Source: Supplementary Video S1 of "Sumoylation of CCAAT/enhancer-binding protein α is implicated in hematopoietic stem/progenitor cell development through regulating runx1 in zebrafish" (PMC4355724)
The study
The authors block the SUMO pathway in zebrafish embryos, with morpholinos or mutants, and ask whether this protein modification matters for definitive hematopoiesis, the wave that makes hematopoietic stem/progenitor cells (HSPCs). Earlier work had shown that HSPCs arise from the endothelium of the aorta.

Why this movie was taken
It is the control for a matching movie of a SUMO-deficient embryo. The embryo is from the Tg(flk1-EGFP) line, in which endothelial cells are green. It is labelled "Control"; whether it was injected with a control morpholino is not stated. Single panel, live confocal time-lapse; DA is the dorsal aorta, AV the axial vein. Numbers seen in some frames are added labels. The methods give one z stack every 2 min from 30 to 50 hours post fertilization, but the file has about 350 frames, so the exact span and frame interval are unsure. No clock or scale bar is visible in the frames supplied.

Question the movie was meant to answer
In a control embryo, do cells of the aortic wall change shape, position or attachment over this period, and if so where and how often?

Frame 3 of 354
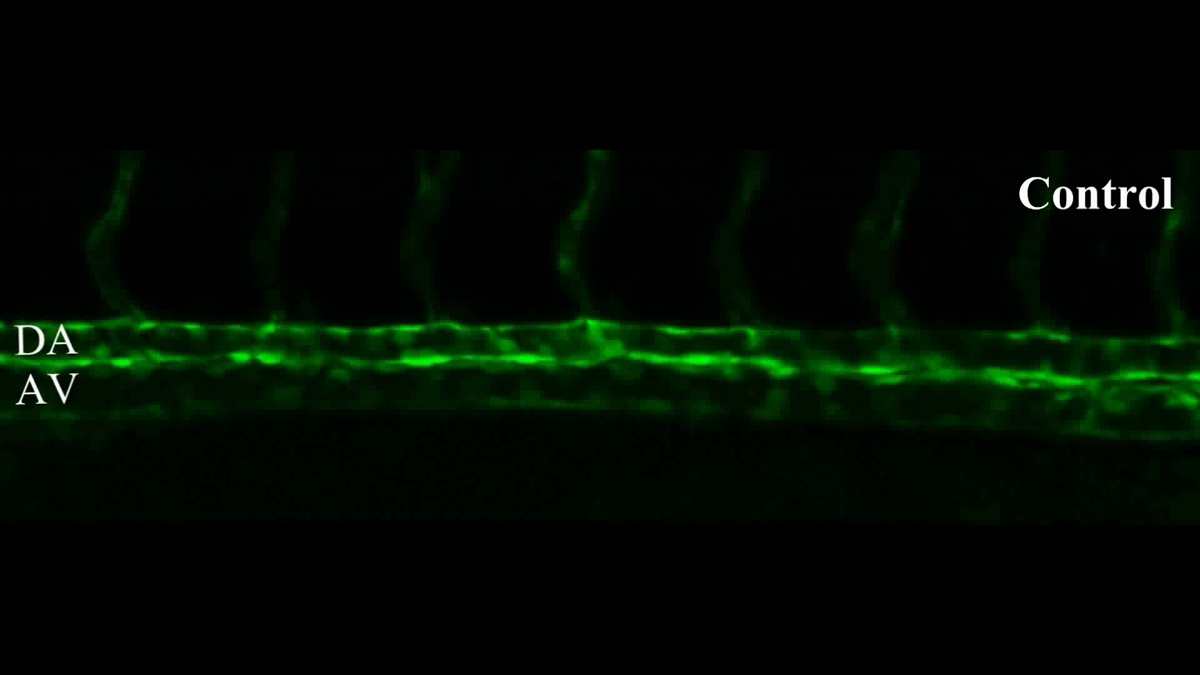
The trunk's two main vessels run in parallel here: the dorsal aorta carries blood tailward and the axial vein beneath it returns blood toward the heart. The flk1 promoter drives EGFP in their endothelium, so the reporter outlines the vessel walls and leaves the lumens dark. Earlier zebrafish work showed that some cells in the aortic floor are hemogenic: they bend toward the vein, detach and enter the space below the aorta as HSPCs while neighbouring cells close the gap. Exit does not require division, but some of these cells do divide before or after leaving (PMC6105311). With the SUMO pathway presumably intact, this control should show how often and where such exits occur.

At the start, the aorta is already a continuous tube, with intersegmental vessels rising from its roof at regular, segmental intervals. Most floor cells are thin and stretched along the vessel, but two plump, strongly flk1-EGFP-positive cells sit side by side near the second intersegmental vessel; neither is detached. The floor signal is stronger than the roof's, perhaps because the aortic floor and venous roof lie too close to separate. Below the fourth intersegmental root, a band crosses the aorta; it is probably side-wall endothelium seen face-on, rather than an emerging cell.

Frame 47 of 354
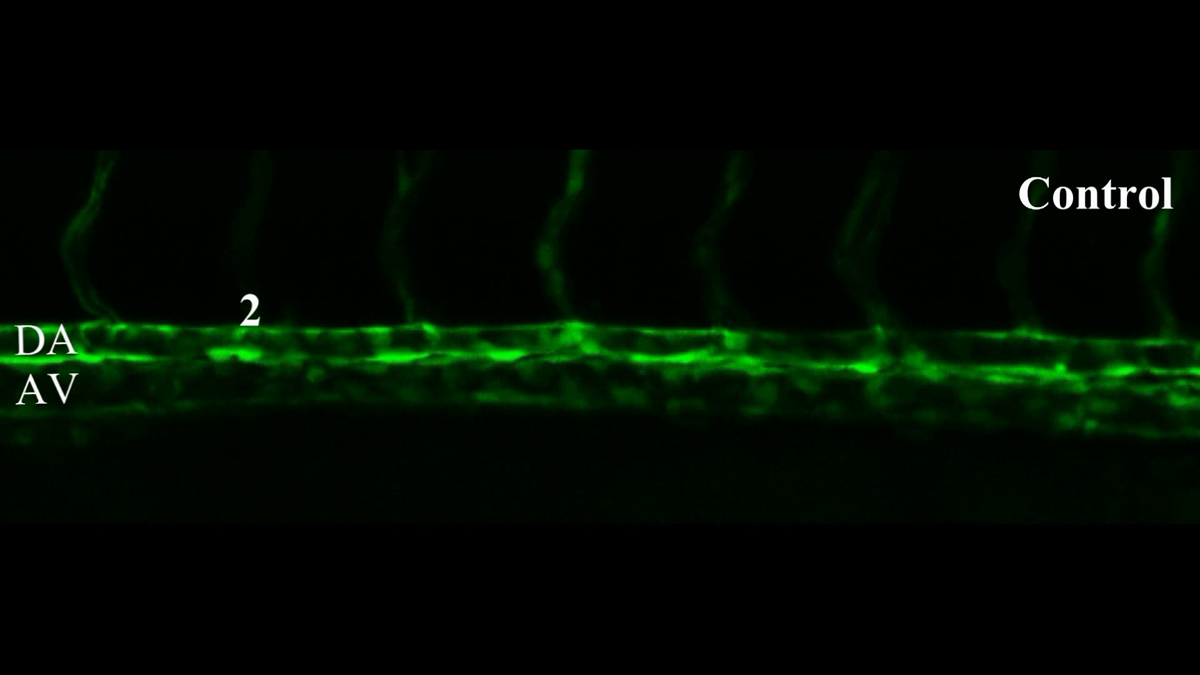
Two neighbouring cells in the aortic floor, near the second intersegmental vessel, are probably hemogenic cells preparing to leave the wall. They stand out as short, thick, strongly flk1-EGFP-positive bodies beside the thin, stretched endothelium, and the authors' "1" and then "2" seem to pick them out in turn.

Their shapes change slowly. The first cell is most compact early on, then looks longer and lower, while its partner becomes thicker. Both still lie in line with the floor, so I see no completed exit even though the label has moved on. In earlier zebrafish work, emerging cells bend and contract while still tied to their neighbours, probably through actomyosin tension and junction remodelling. This pair would fit that attached phase, but a shift in focal plane or overlapping cells could also alter their outlines. Elsewhere, the aortic wall stays continuous.

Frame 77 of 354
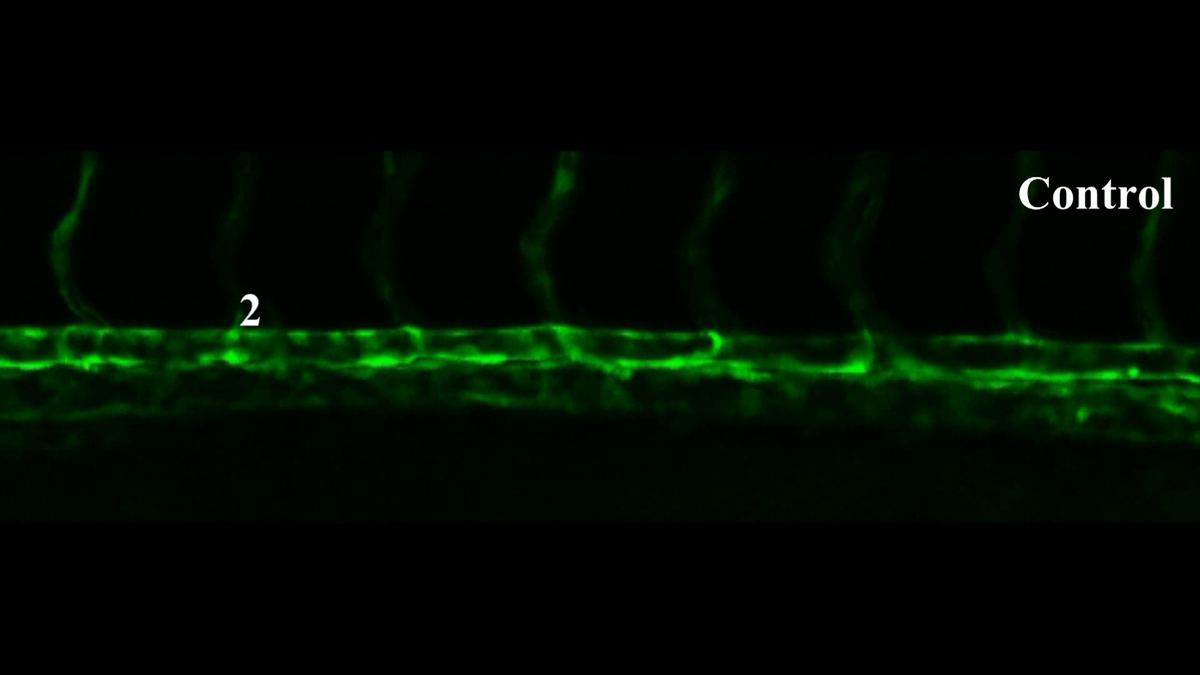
The labelled cell in the aortic floor appears to be contracting while still attached, consistent with a hemogenic cell approaching exit. The pair stays recognisable for most of the interval, then late on cell 2 is a short, thick body while its neighbour toward the first intersegmental vessel is reduced to a thin strip. That neighbour may have flattened, left the wall or slipped out of focus; I see no free cell that would prove an exit.

Farther along, between the fourth and fifth intersegmental vessels, a small rounded EGFP-positive bulge appears on the venous side of the floor, then becomes lower. It could be a cell entering the space between the vessels, but venous endothelium could look the same.

At the fifth intersegmental root, a thick patch sharpens into a crescent spanning the aorta. Similar bands become clearer at other roots, so this is probably side-wall endothelium bordering the branch openings, brought out by a small focal shift, rather than an emerging cell. The floor remains continuous.

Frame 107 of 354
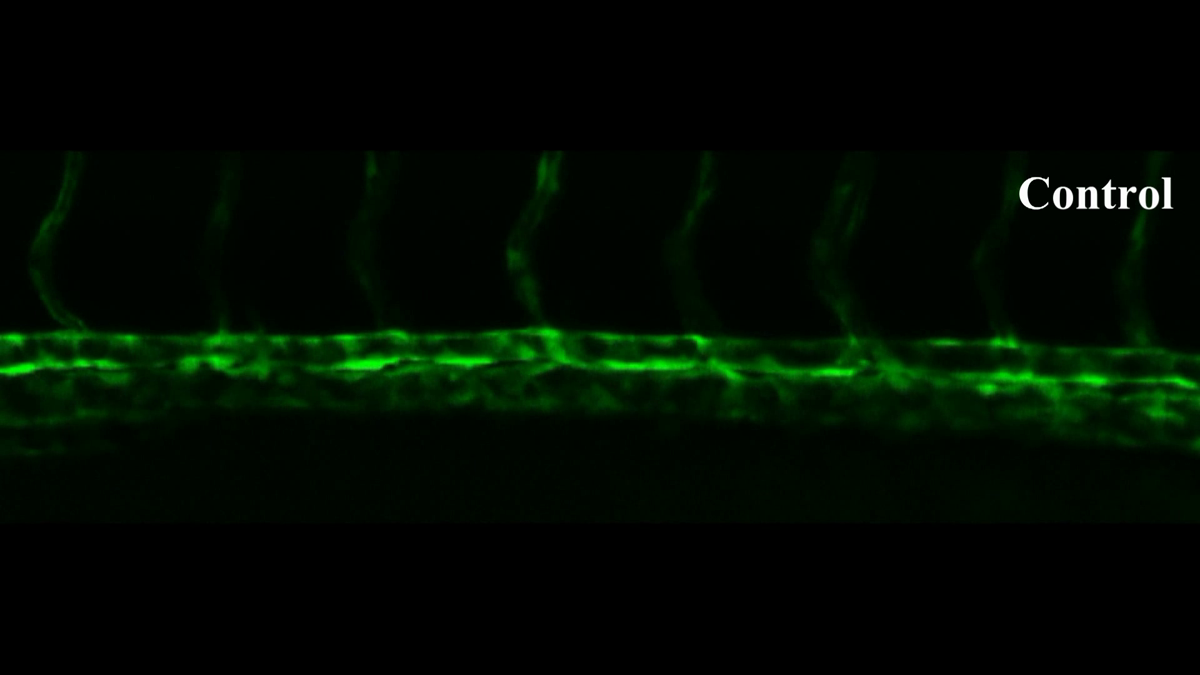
The hemogenic candidates near the second intersegmental vessel contract and relax while still in the aortic floor, so no exit is completed here even though label "2" disappears early. Cell 2 first shortens along the vessel by about a fifth and becomes more rounded, then lengthens again and looks lower and more arched. Its neighbour toward the first vessel thickens again from a thin strip into a stout, downward-curving body. That regrowth weakens my earlier suggestion that the neighbour had left; it more likely changed shape in the wall or moved through the focal plane. In other zebrafish aortas, emerging cells narrow in phases of contraction and pause (PMC6105311), which would fit cell 2.

Below the floor between the fourth and fifth vessels, the small EGFP-positive bulge splits into two prongs, draws together, then parts into two small round bodies and is gone before frame 100. The floor cell above does not change, so this could be a crawling cell in the sub-aortic space or a cell breaking into fragments; I cannot trace it to the floor. Near the first vessel, an elongated body becomes distinct beneath the floor, either a sub-aortic cell or the venous roof. The fifth-root crescent fades, consistent with side wall leaving focus.

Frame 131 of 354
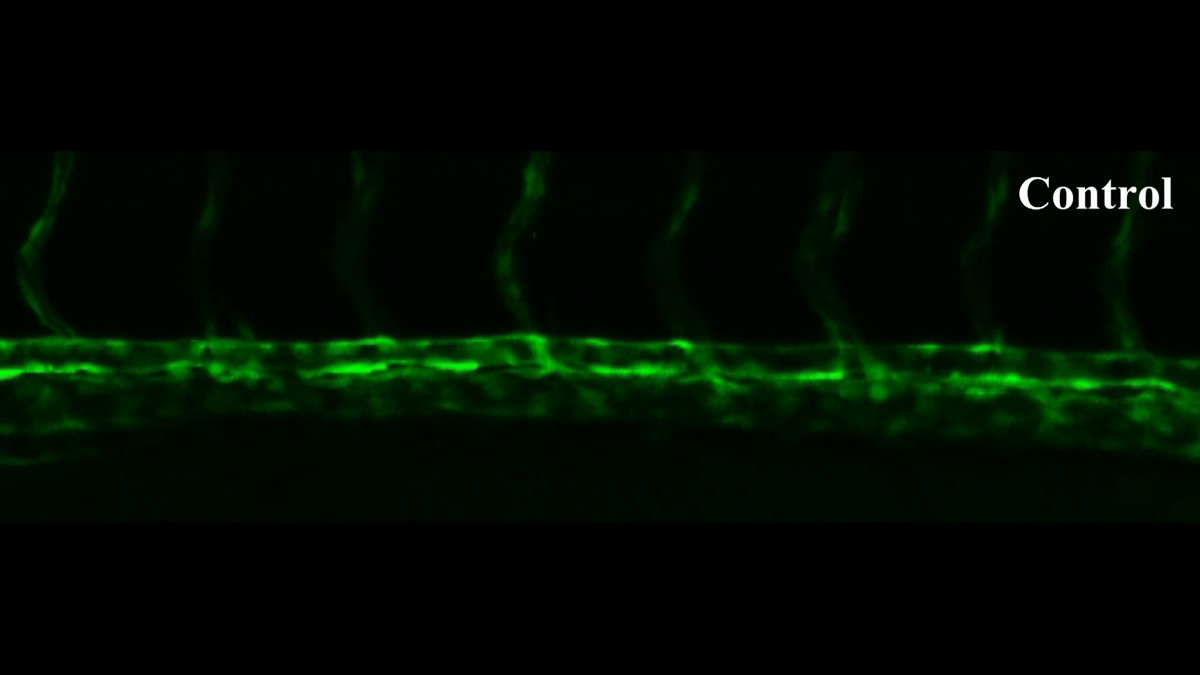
Cell 2, near the second intersegmental vessel, is losing its place in the aortic floor. It first stretches toward its neighbour, then at about frame 126 the bright link between them thins sharply and cell 2 rounds into a small separate body, lying slightly lower than before. Its neighbour stays in the wall as a thick block. Breaking of the last contact on one side, followed by rounding under cortical tension, would fit a hemogenic cell close to release. Cell 2 also dims slowly, so part of it may be leaving the focal plane, and it is not yet clear of the floor.

Between the fourth and fifth vessels, the floor endothelium remains a long, thin, flk1-EGFP-positive strip, as expected for cells still stretched along the flow axis. Not every floor cell is being remodelled at once.

Just past the sixth vessel, a rounded body becomes distinct below the floor late on. It may be a cell in the sub-aortic space, though it touches a side-wall band and could be venous roof.

Beside the second vessel, a short process now rises above the aortic roof, in line with a band across the aorta from the venous side. It is probably a secondary sprout from the vein, known at this stage.

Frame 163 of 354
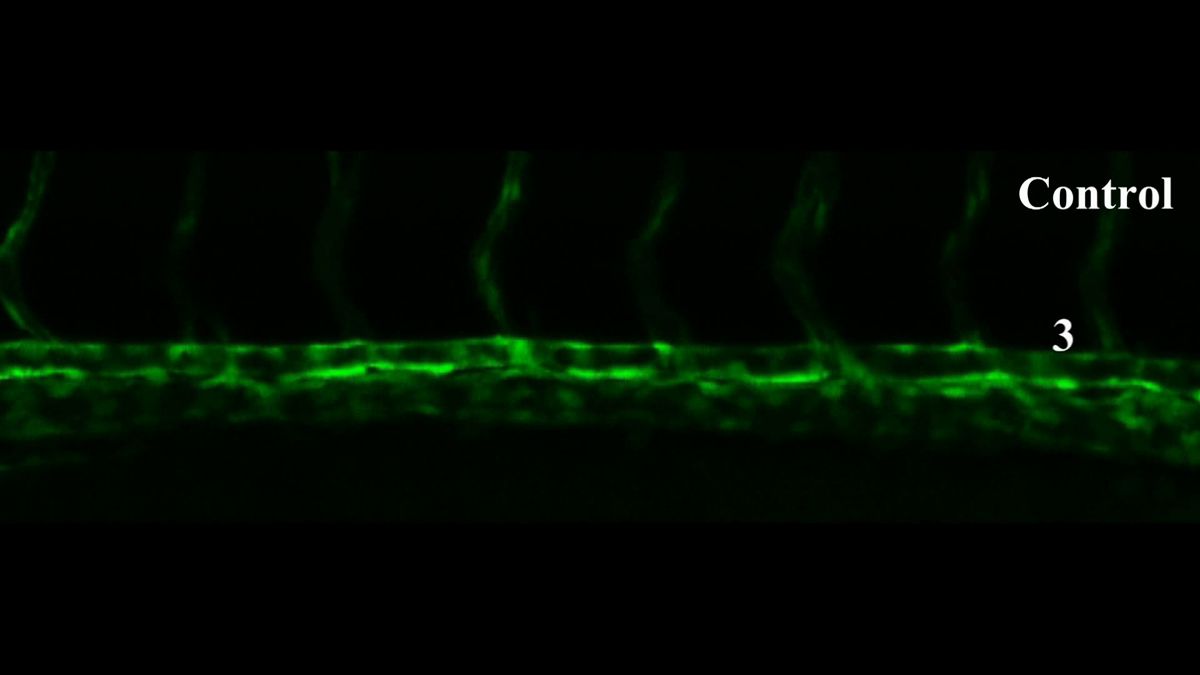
Cell 2 is lost from the aortic floor, probably because it has left the wall. Its round body shifts tailward and down, and by about frame 138 only a thin, faint strip of floor remains at its old site. At the same time flk1-EGFP brightens just beside it, at the base of the sprout near the second vessel, then fades as a strand grows tailward below the floor. Cell 2 may have crawled along the underside of the aorta into this strand, but it overlaps the venous sprout and I cannot separate the two. The wall shows no open breach, as expected if neighbours seal it. Cell 1 stays behind as a compact block.

A third hemogenic candidate is reshaping between the seventh and eighth vessels, where the authors add "3". A short thickening in the floor strip becomes a compact, brighter body, still in line with the floor.

The rounded body past the sixth vessel first stands clear of the floor, then elongates and is lost as a distinct body by mid-interval. A released cell moving away would do this, but so would a venous cell leaving focus. Between the fourth and fifth vessels, the floor cell keeps its length and attachment.

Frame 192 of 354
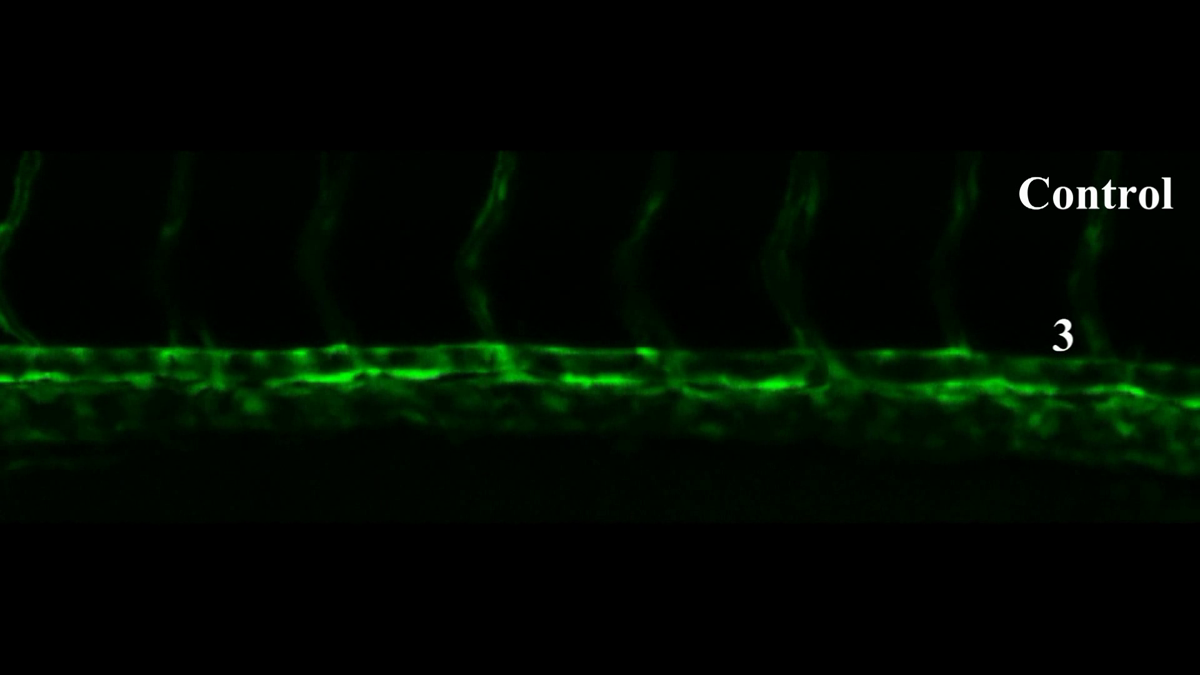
The third candidate is lost from the aortic floor between the seventh and eighth intersegmental vessels, a possible exit. It stays a compact, strongly flk1-EGFP-positive body until about frame 186, then shrinks and is almost gone within some eight frames. The floor cell just headward of it brightens at the same time, so a general loss of focus does not explain the change. From about frame 188 a faint round body appears on the venous side, roughly one aortic diameter below the floor. It could be the released cell, but it is already visible before the last of candidate 3 fades and I cannot join the two. A thin strip of floor persists at the site, so the wall looks sealed.

The floor cell between the fourth and fifth vessels first stays long and smooth; late on, a small nub appears on its venous side. This may be the start of outward bending, but a venous process touching it would look similar.

Between the second and third vessels, the strand growing tailward below the floor swells at its tip, and a rounded body stands there from about frame 170. This could be the lost cell 2 migrating through the sub-aortic space, or venous endothelium.

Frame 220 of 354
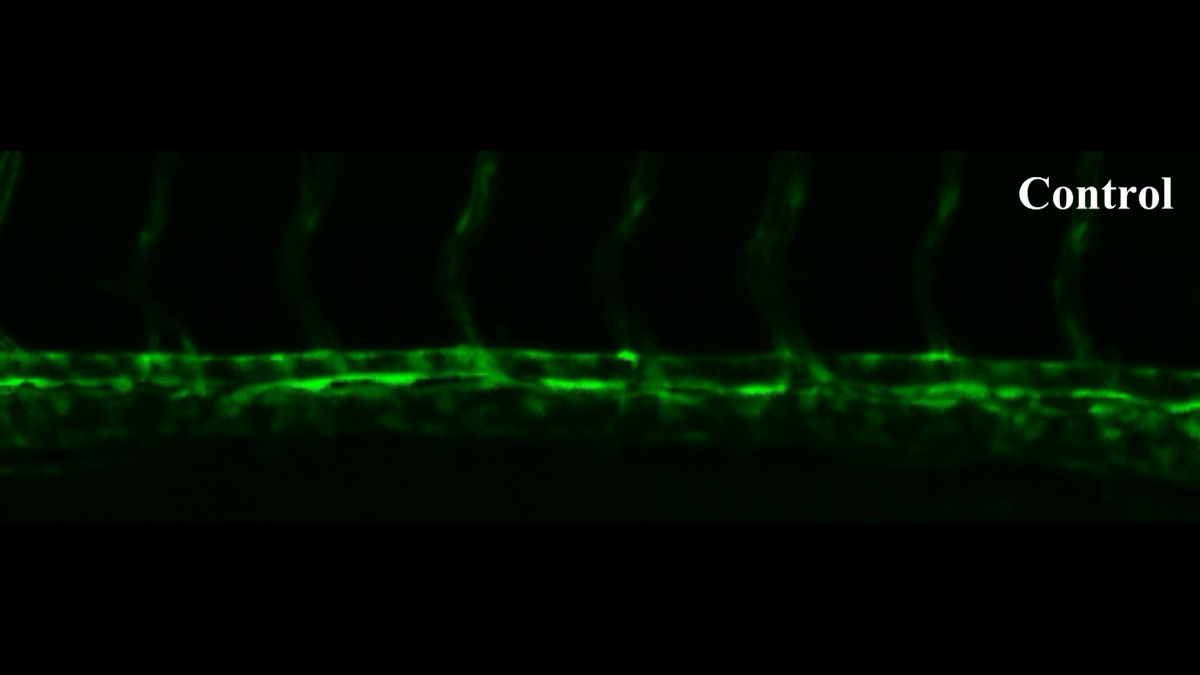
The sprout beside the second intersegmental vessel connects to it in this interval. Its tip lengthens above the aortic roof and curves over until it meets the vessel, making a Y-shaped root. This is what a secondary sprout from the vein does when it joins a primary intersegmental vessel; such sprouts start at about 30 to 32 hours, and a stable connection can turn the vessel into a vein (PMC6737902). Flow is not shown here.

Where candidate 3 stood, the floor remains a thin, dim strip. The faint round body beneath it persists for most of the interval and then dims, while the cell just headward draws into a short, bright segment. If the body is candidate 3, it has not been carried off by blood flow.

The floor cell between the fourth and fifth vessels is still anchored in the wall. Its small nub is lost early, so a start of outward bending now looks unlikely. Beside the fifth root, a roof cell thickens into a hooked body with a short tip toward the lumen, probably endothelium reshaping around the branch opening.

Beside the third vessel, adjoining floor segments merge into one smooth strip whose headward end slopes toward the vein. This could be a curving attached cell or overlapping venous roof.

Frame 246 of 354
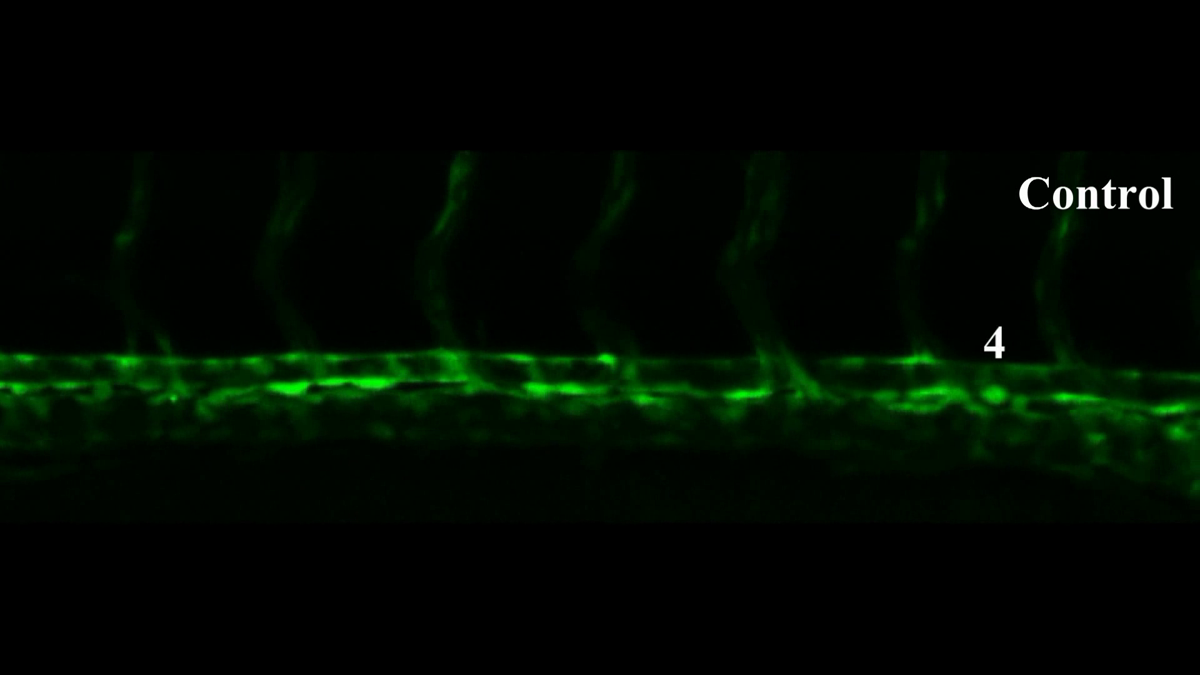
A cell in the aortic floor between the seventh and eighth intersegmental vessels has rounded up, probably a hemogenic cell either nearing exit or preparing to divide. Over this interval it goes from about two and a half times longer than thick to about one and a half times, grows brighter in flk1-EGFP, and the authors then add "4" above it. It remains level with the floor, so release is not shown. Loss of the flat shape probably reflects actomyosin contraction and shrinking contacts, which exit and mitosis both require. It lies just headward of the place where candidate 3 was lost, so it is probably that cell's neighbour rather than the same cell. A small block below the floor at candidate 3's old site also becomes clearer; it touches the venous roof and could belong to either vessel.

The floor cell between the fourth and fifth vessels stays in the wall, but its uniform strip becomes two thicker parts with a shallow notch, perhaps two adjoining cells. Near the fifth root, a small flk1-EGFP-positive body sharpens below the floor late on; it could be venous, and I cannot trace it to the aorta. The hooked roof cell becomes more compact without leaving, consistent with local endothelial reshaping.

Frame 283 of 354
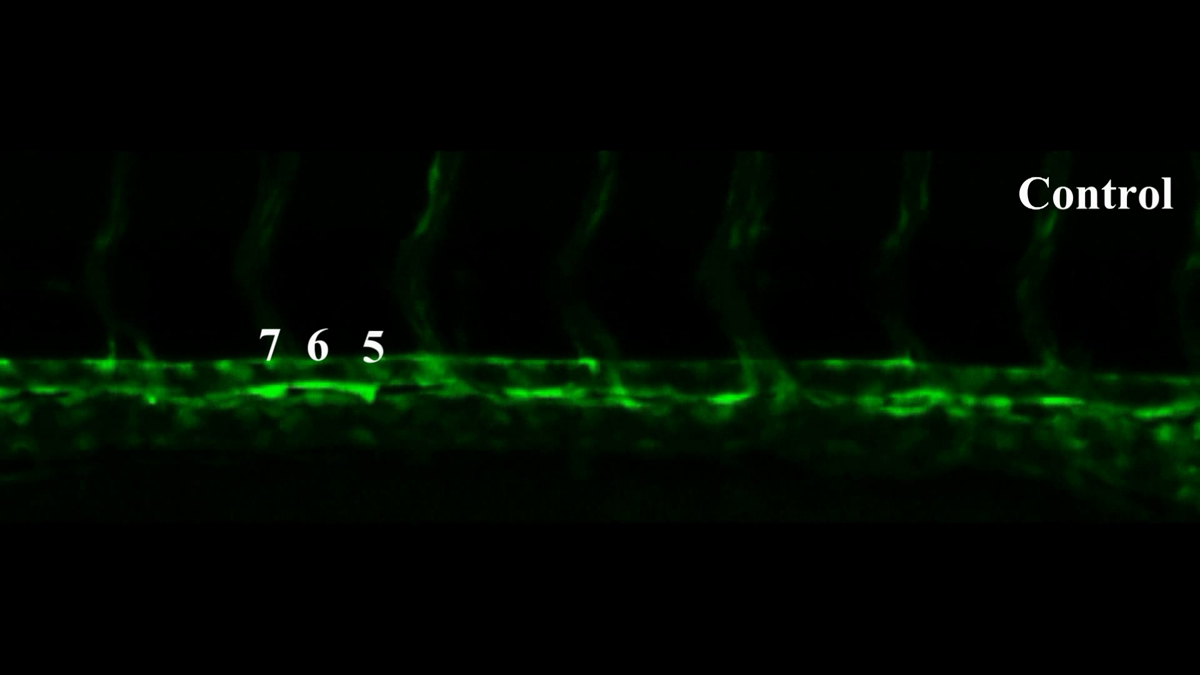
Cell "4", between the seventh and eighth intersegmental vessels, appears to divide within the aortic floor. Its round body is replaced in a single frame step (247 to 248) by two similar round bodies side by side along the vessel. They then flatten and move apart, and by about frame 254 form one strip twice as long as the parent. Total flk1-EGFP signal there hardly changes, so the cell has not simply left. In other zebrafish aortas, cells undergoing emergence also divide in the wall, and their daughters can exit later (PMC6105311). No nuclear marker confirms mitosis here.

A cell between the third and fourth vessels is bending out of the wall toward the vein, the clearest outward deformation so far. Cell "5" keeps a smooth underside at first; then its end next to the thin floor turns down and lengthens into a pointed tip, while its other end stays joined to cell "6". This fits a hemogenic cell buckling while still attached, probably through actomyosin contraction and uneven loss of contacts. The darker space beside the tip makes overlapping venous roof less likely, but release is not shown. Cell "6" stays a thin, slightly arched strip, and "7" was already a thick, cup-shaped body, so these neighbours are not changing in step.

